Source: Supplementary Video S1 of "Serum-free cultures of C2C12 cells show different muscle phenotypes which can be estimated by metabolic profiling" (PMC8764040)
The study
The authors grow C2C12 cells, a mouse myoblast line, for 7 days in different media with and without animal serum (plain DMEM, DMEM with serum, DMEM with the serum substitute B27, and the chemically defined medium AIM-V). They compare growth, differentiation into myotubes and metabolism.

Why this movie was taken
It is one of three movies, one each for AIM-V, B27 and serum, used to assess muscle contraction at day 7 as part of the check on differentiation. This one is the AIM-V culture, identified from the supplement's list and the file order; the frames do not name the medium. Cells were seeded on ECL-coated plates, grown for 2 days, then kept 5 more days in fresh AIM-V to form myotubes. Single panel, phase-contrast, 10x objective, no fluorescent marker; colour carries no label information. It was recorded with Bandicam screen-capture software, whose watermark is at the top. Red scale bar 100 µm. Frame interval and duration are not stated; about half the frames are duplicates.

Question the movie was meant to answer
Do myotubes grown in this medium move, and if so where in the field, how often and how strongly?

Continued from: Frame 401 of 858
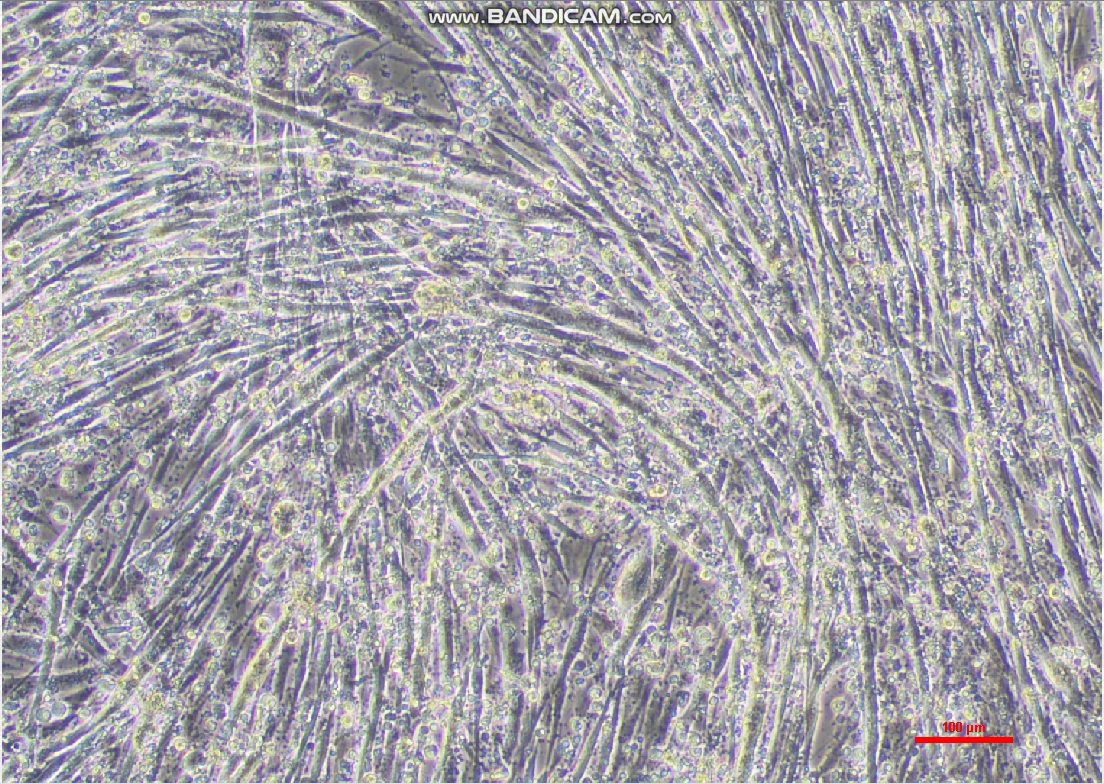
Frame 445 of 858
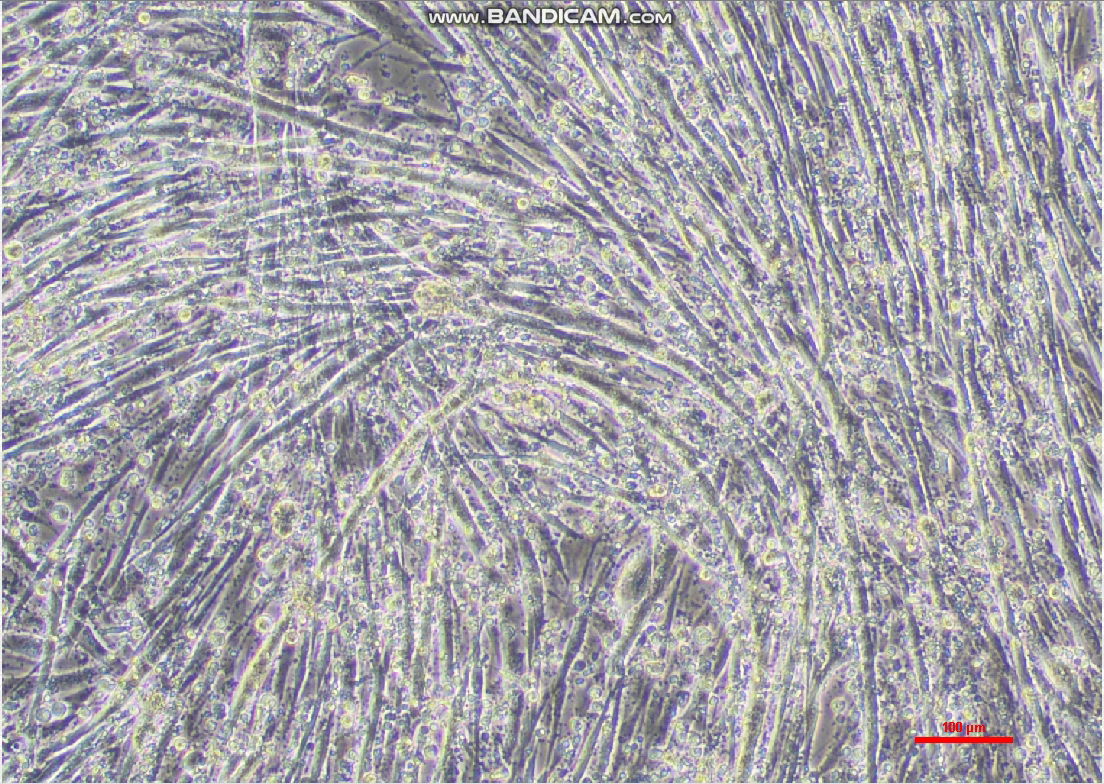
The strip twitches five times close beside the granular clump at the swirl's centre, yet the clump itself hardly moves. The strip's upper part is drawn down and away from the clump by about 0.7 µm in each beat, only some tens of micrometres from it, while the clump's shift is under 0.1 µm. The clump, probably dying cells or debris, is therefore not firmly tied to the active fibre. It is held by other cells or by the plate, or is joined to the strip so loosely that the pull is lost.

The centre of the swirl is thus mechanically patchy: a working fibre and still fibres lie together where several directions of alignment meet. Fibres of the neighbouring arc are pulled only along the short stretch next to the strip. This shows that convergence of fibres does not by itself make them act together.

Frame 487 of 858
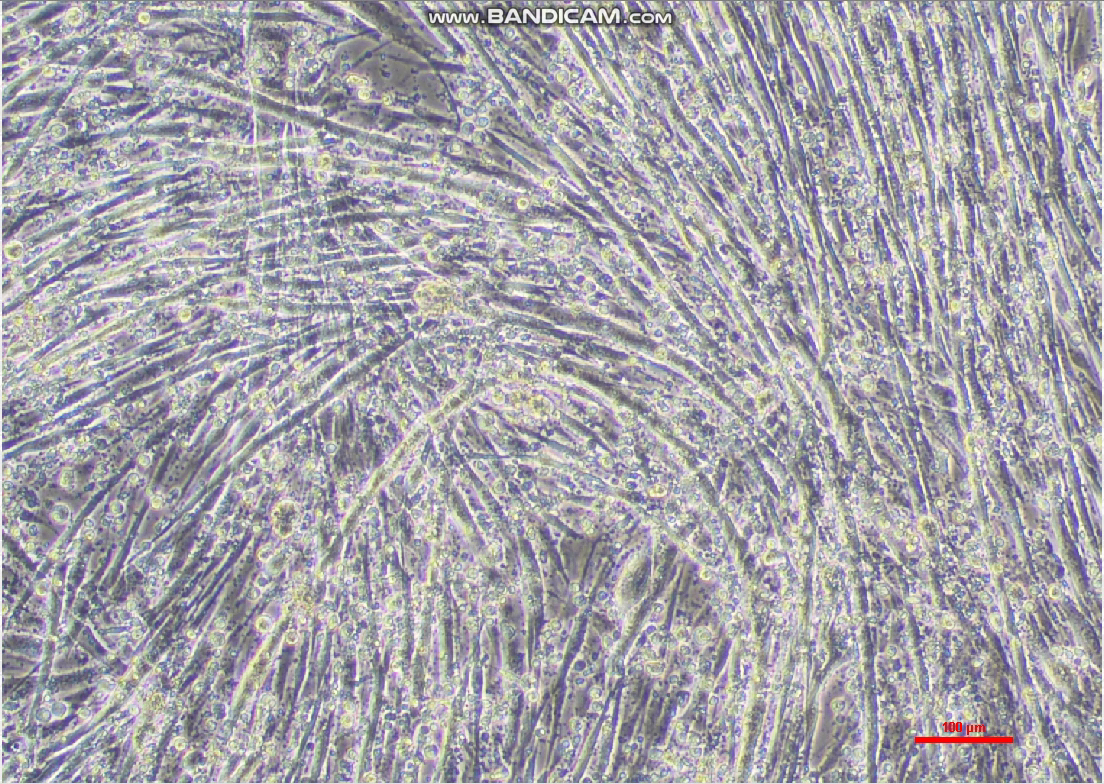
The strip twitches four times here and is shortening again as the interval ends, and one of these beats is weak. Near frame 478 it moves only about half to two-thirds as far as usual, both above and below the crossing. The beat comes on time and the next one follows about nine to ten frames later. Timing and strength can therefore vary separately: the step that sets the rhythm ran as usual, while less calcium was released, or fewer sarcomeres took part. Both are guesses, since neither is visible.

Other C2C12 studies report that myotubes rarely contract robustly by themselves under ordinary conditions, and that repeated depolarisation helps sarcomeres to assemble (PMC4650824). A fibre that fires steadily might therefore promote its own maturation, although this recording is too limited to show any such change. The clump and the pear-shaped body in the gap keep their places.

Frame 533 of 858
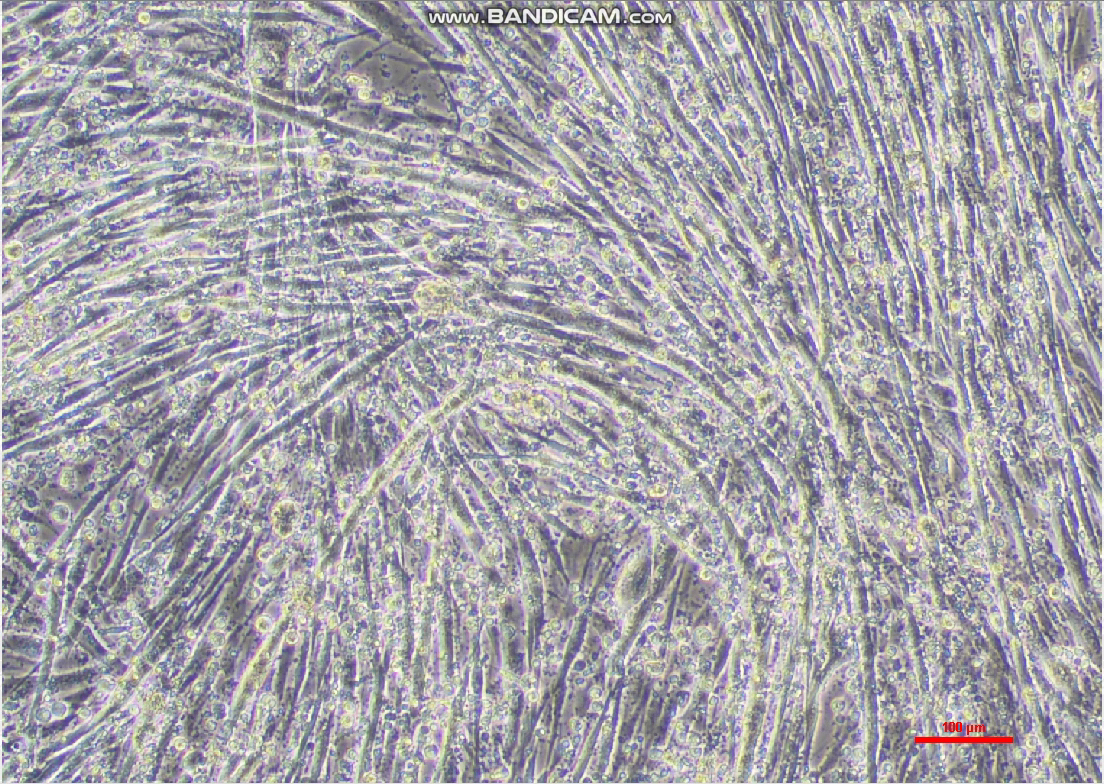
The strip twitches five times, counting the contraction already under way as the interval opens, with near its usual stroke. Fibres farther out, including those running into the cell-poor gap, keep their lengths and bends.

The bodies on the sheet help to separate pulling from drifting. Small refractile bodies on the strip move in and out with every beat, so they report the fibre or matrix they are attached to. The large round body beside the lower part of the slanting fibre stays still, which fits the finding that this part of the fibre is not shortening. A body that merely drifted in the medium would wander without returning to its starting point on every cycle. The stillness of the round body is therefore informative about its own patch only, and says nothing against contraction a hundred or more micrometres away.

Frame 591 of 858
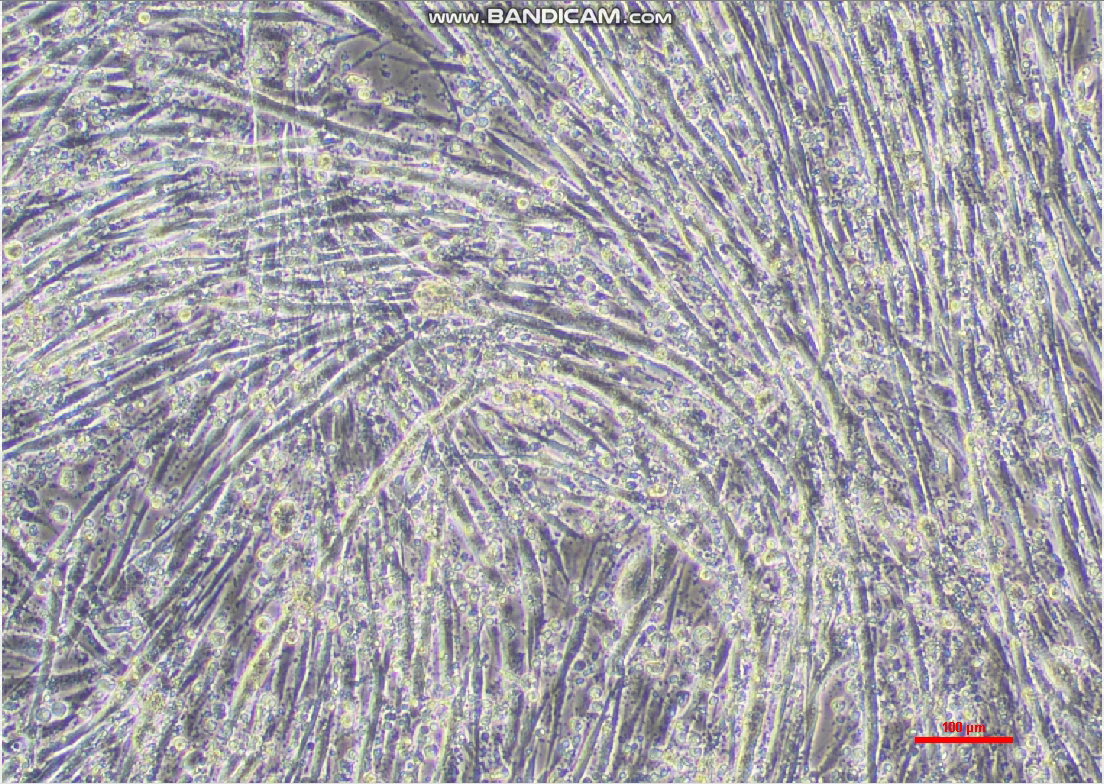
The strip twitches six times, at slightly longer intervals of about ten frames; earlier beats were nearer nine and a half frames apart. The change is small, but it suggests that whatever brings the fibre back to threshold is running a little slower. Slower recovery of membrane potential, slower refilling or release of calcium stores, or slight cooling of the dish could each do this. The movie cannot separate these, and an unsteady capture rate could mimic them.

Each beat again shows the ordered shift and return expected of muscle: displacement is least at the crossing, largest some 50 µm to either side, and fades beyond. SERCA is known to clear the calcium that allows this return. The slanting fibre itself moves only where the strip crosses it. The central clump and the parallel bundles on the opposite flank keep their positions.

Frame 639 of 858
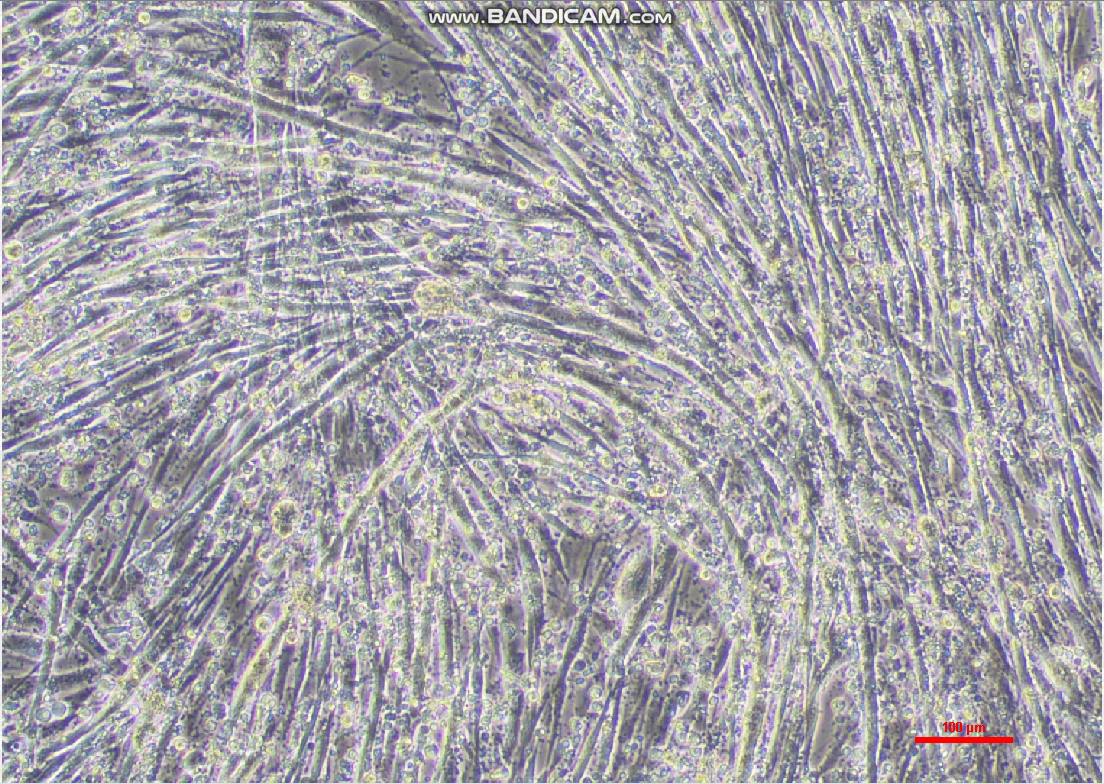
The strip twitches five times, while the thick slanting fibre keeps its length and is only nudged where the strip crosses it. The most conspicuous fibre in this part of the swirl is thus not the working one. Its brightness probably means that it is taller and rounder than its neighbours, perhaps lying partly over them, but neither thickness nor height shows that a myotube is excitable or has organised sarcomeres.

The difference between the two fibres is useful because they share the same medium, age and patch of plate. Nutrients or ions in the medium are unlikely to explain why one contracts and the other does not. Individual history, such as when each fused, how far Cav1.1 and RyR1 have come together, or how firmly each is anchored, is a more likely reason, though none of these can be seen. The large round body stays still beside the lower, unmoving part of the slanting fibre.

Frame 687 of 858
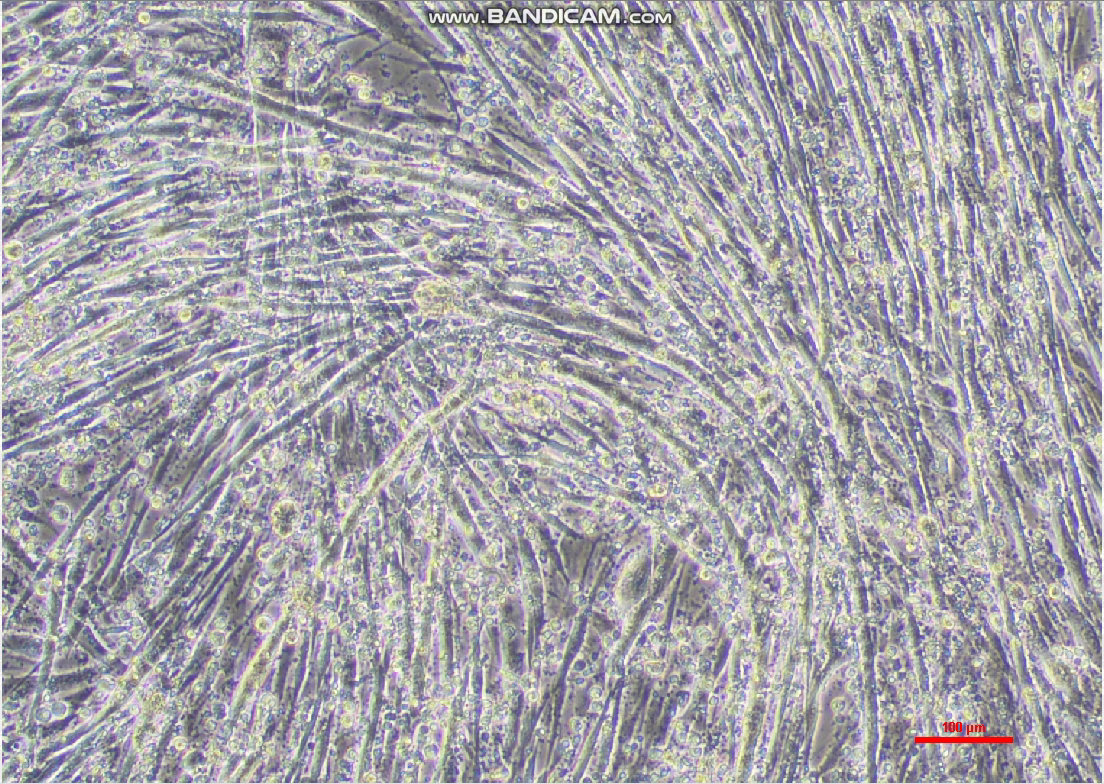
The strip twitches five times, which shows that at least one fibre in this culture works as muscle. To shorten and relax on each beat it probably has actin and myosin arranged well enough to pull along one axis, a way to release calcium, and pumps to clear it. In other C2C12 cultures these late steps often lag behind fusion: myotubes generally stay immature, with little sarcomere structure and hardly any robust spontaneous contraction (PMC4650824).

The neighbouring fibres are as long and as well aligned, yet do not move by themselves. Long form and contraction therefore do not go together in every fibre here. The quiet ones may lack sarcomeres or junctions between Cav1.1 and RyR1, or may be complete but unexcited. The pear-shaped body in the gap and the parallel bundles on the opposite flank stay put, so the contraction remains confined to the one site.

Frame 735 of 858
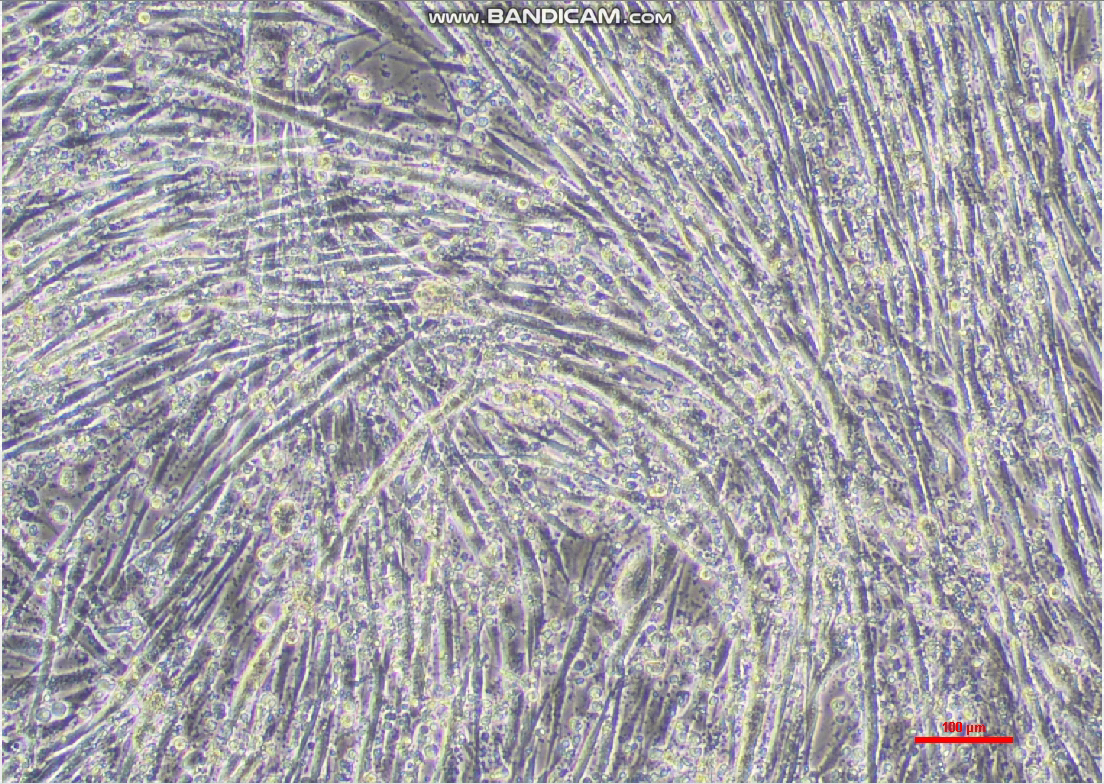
The strip keeps twitching at the swirl's centre, five times in this interval, and the arc above the cell-poor gap does not join in. The arc is a sensitive place to look: if a curved fibre is held mainly at its ends, even slight shortening should flatten the bend and carry its middle sideways, towards the gap. The arc keeps its curvature, so its fibres are probably not contracting, although anchorage along the whole fibre would weaken this test.

A dim, round body between the slanting fibre and the gap creeps a few micrometres over the same time. It moves slowly in one direction and does not return with the beat, so it is probably a loose cell or debris drifting just above the sheet. Contraction has the opposite signature here: fast, repeated, reversible, and tied to the axis of a fibre.

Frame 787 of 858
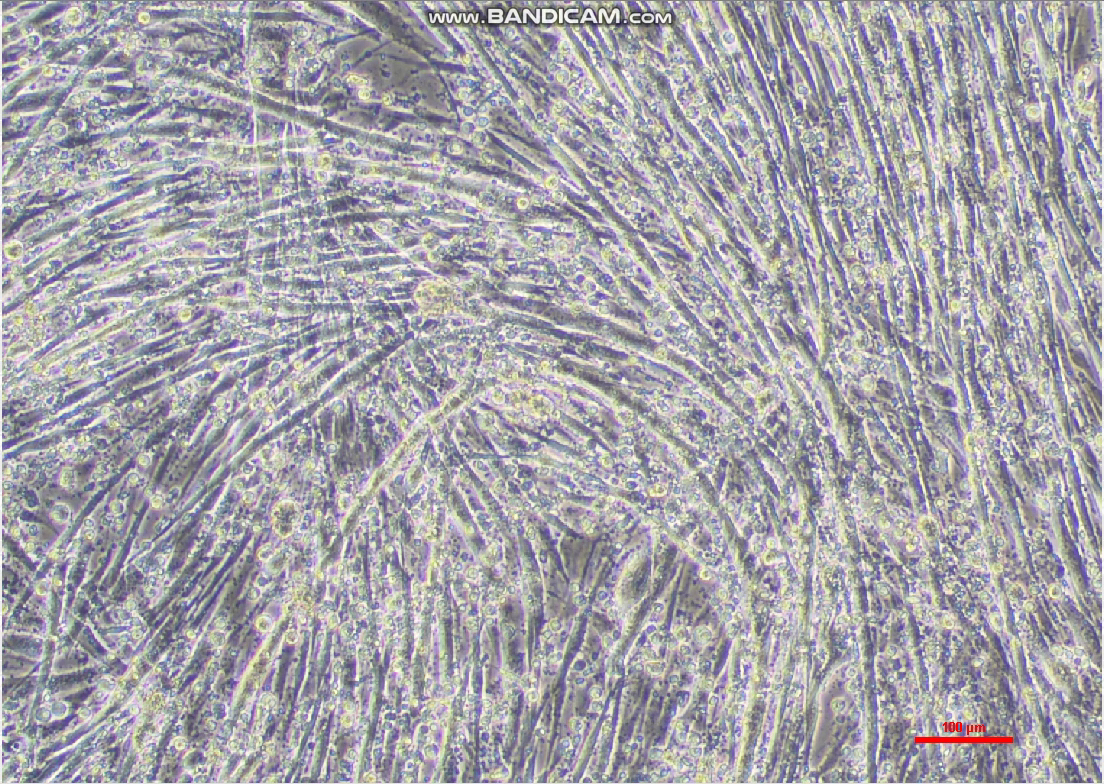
The strip twitches five times, and the beat near frame 760 is weak, with only a little over half the usual movement. It still arrives on time, and the beats after it are of ordinary size, so neither the rhythm nor the fibre's capacity has failed. A transient fall in calcium release, or recruitment of only part of the fibre, would give this pattern. Steady exhaustion of ATP would instead be expected to weaken successive beats.

Around the cell-poor gap, the arc keeps its bend, the pear-shaped body keeps its outline, and the thin fibres beside it keep their spacing. A medium could affect contraction through the ions that set membrane potential, the fuel that supplies myosin and SERCA, or growth factors that favour sarcomere assembly. None is measured here, and one active fibre in one field cannot show which matters.

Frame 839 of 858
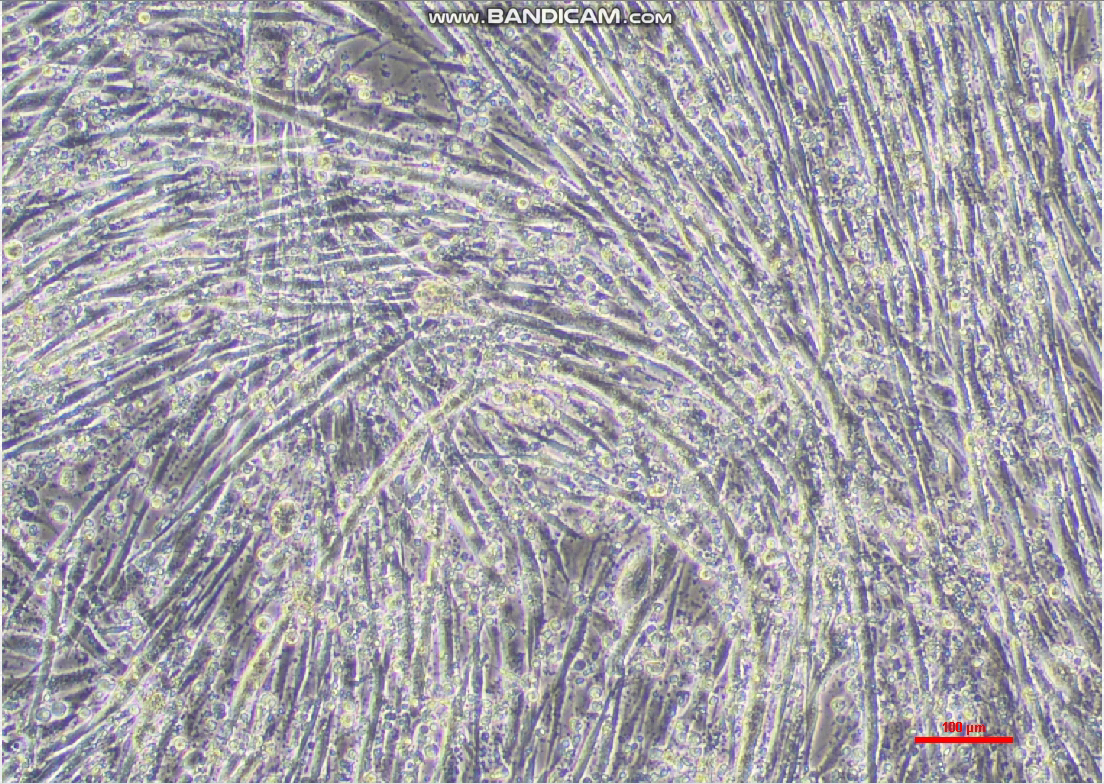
The strip twitches six times, with almost the same stroke as in the opening frames. So many beats without a lasting fall in movement argue against marked fatigue during filming: ATP supply to myosin and SERCA evidently keeps pace with this work, at least as judged by distance moved. A decline in force could be partly hidden if movement is limited by the attachments.

For the movie's question, the moving site is the fibre strip crossing the slanting fibre at the swirl's centre, it beats about once every nine to ten frames, and it draws in by about 0.7 µm on each side. The arc above the gap, the pear-shaped body and the parallel bundles do not move with it.

Calcium imaging could show whether each twitch follows a calcium rise, and whether silent neighbours also have calcium rises without shortening. Caffeine, which opens RyR1 directly, could test whether those neighbours can contract at all.

